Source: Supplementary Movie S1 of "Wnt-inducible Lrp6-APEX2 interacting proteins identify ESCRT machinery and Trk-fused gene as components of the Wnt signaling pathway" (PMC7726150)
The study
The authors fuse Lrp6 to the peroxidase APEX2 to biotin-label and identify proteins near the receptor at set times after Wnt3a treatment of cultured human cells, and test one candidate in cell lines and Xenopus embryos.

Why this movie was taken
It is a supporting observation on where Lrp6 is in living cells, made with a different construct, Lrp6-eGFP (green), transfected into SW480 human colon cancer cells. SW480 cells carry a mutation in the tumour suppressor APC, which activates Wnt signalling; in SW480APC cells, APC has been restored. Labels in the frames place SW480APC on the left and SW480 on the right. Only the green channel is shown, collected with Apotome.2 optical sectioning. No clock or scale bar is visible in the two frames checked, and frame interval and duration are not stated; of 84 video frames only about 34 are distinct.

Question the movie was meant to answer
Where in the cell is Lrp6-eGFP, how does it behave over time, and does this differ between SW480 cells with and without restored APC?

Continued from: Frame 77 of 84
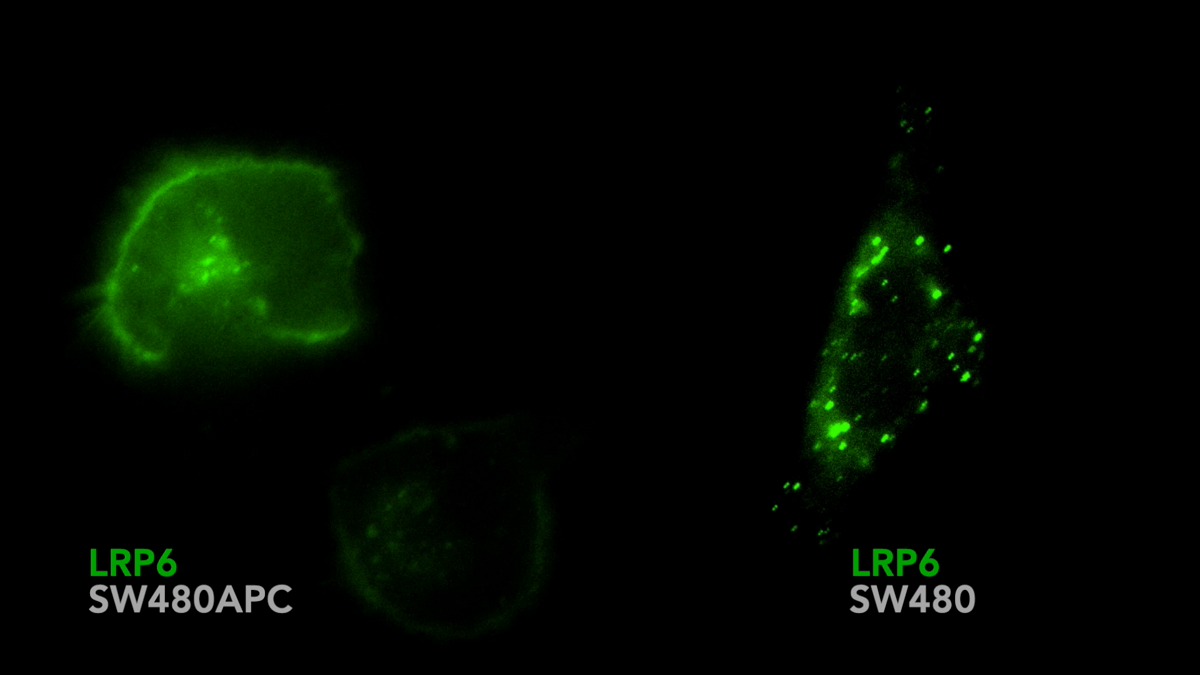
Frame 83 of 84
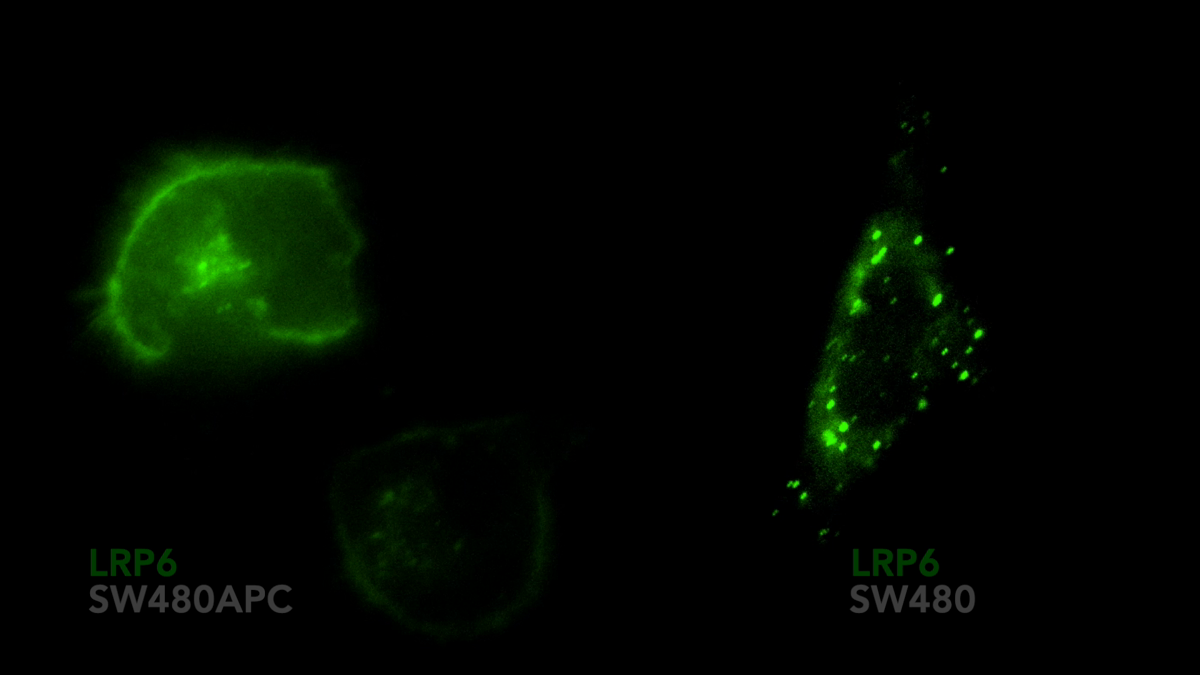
Lrp6-eGFP compartments rearrange once more early in this interval, then show no further change while this image is held to the end of the fade.

In SW480, the bilobed lower body opens into two spots again. This repeated joining and parting fits docking, or brief contact in projection, rather than fusion. The streak along the inner nuclear margin reduces to a short, elongated spot with haze below, so it was probably a transient tubule or aligned vesicles. A punctum on the lower outer nuclear edge shifts toward the lower process, where another appears near the tip pair.

In the brighter SW480APC cell, the granule inside the outer flank disappears, so whether it moved deeper or left focus is unknown. The central pool changes shape without becoming clearly more compact, and paired dots appear below it. The dimmer cell's internal spots also rearrange.

Vesicles move in both lines, but only SW480APC shows continuous surface Lrp6-eGFP. That fits greater surface retention with APC, although three cells cannot establish cause or measure endocytosis.

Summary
Lrp6 is delivered to the plasma membrane and internalised into endosomes, so its location reflects the balance of delivery, uptake, recycling and degradation. No clock is given, so times are frame numbers. The movie holds only 14 different images, replaced together from frame 7 onward, about every six frames, so events between them are unseen.

From frame 1, both SW480APC cells carry Lrp6-eGFP along their surface and in internal spots, with a granular central pool in the brighter cell. The SW480 cell holds it in bright puncta, probably endosomes or lysosomes, with no continuous rim. By frame 7 the puncta and the central granules have rearranged. Through frame 83 the SW480 puncta move independently, many only short distances, and repeatedly meet and part. The large lower clusters separate by 37, join by 77 and part again by 83. A streak appears along the inner nuclear margin by 72 and shortens to an elongated spot by 83.

The dimmer SW480APC cell draws in one side mainly between 19 and 43, then creeps further to the end. The brighter one draws in its outer flank from about 13 onward, with receptor-bearing projections from 43 that are clear spikes by 61. Its central granules become more compact up to about 49, with little further net change. Both keep their rims.

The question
The movie answers this partly. Lrp6-eGFP is at the surface and in internal vesicles in both SW480APC cells, but mainly in puncta in the SW480 cell (frames 1, 37 and 83). The dimmer SW480APC cell still has a rim, so high expression alone does not explain surface signal. A rim that faint could hide beneath the SW480 cell's perinuclear haze, but none shows along its thinner processes either. Vesicles move in both lines (1 to 13, 37 to 83). The two SW480APC cells brighten and dim together while SW480 does not follow, so the lines were probably recorded or processed separately; a difference in motility is not established.

The pattern fits more internalisation without APC. In other work, APC loss lets receptor signalosomes assemble without Wnt through a clathrin-dependent route (PMC5861992, PMC8214085). Impaired delivery, slower recycling or slower degradation could give the same picture here. No receptor was followed from surface to vesicle, and three cells without compartment markers or a time scale cannot show cause.

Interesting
1. SW480 compartments touch and separate repeatedly (frames 37, 77 and 83). They may dock, or fuse only briefly, as sorting endosomes or lysosomes do. The contacts are fairly certain in projection, but their nature is not. Most SW480 puncta, even nearly still ones, are drawn out or doubled along one slant, probably by the Apotome. Two-colour Rab5, Rab7 or LAMP1 imaging with fast, single-exposure confocal microscopy would remove that.

2. The brighter SW480APC cell's retracting flank leaves thin, receptor-bearing spikes (61 to 83). These are probably retraction fibres, which could shed surface receptor, though filopodia are possible. I am moderately confident of retraction but have no evidence of shedding. Membrane and actin markers, followed for longer, would show whether receptor is left behind.

3. The streak along the SW480 nuclear margin (72, shorter by 83) could be a recycling tubule or vesicles aligned on a microtubule. It is longer and more curved than the slanted dashes and is seen in more than one distinct image, but confidence in its identity is low. Co-imaging sorting nexins or retromer with tubulin, then depleting retromer or depolymerising microtubules, would separate the two.

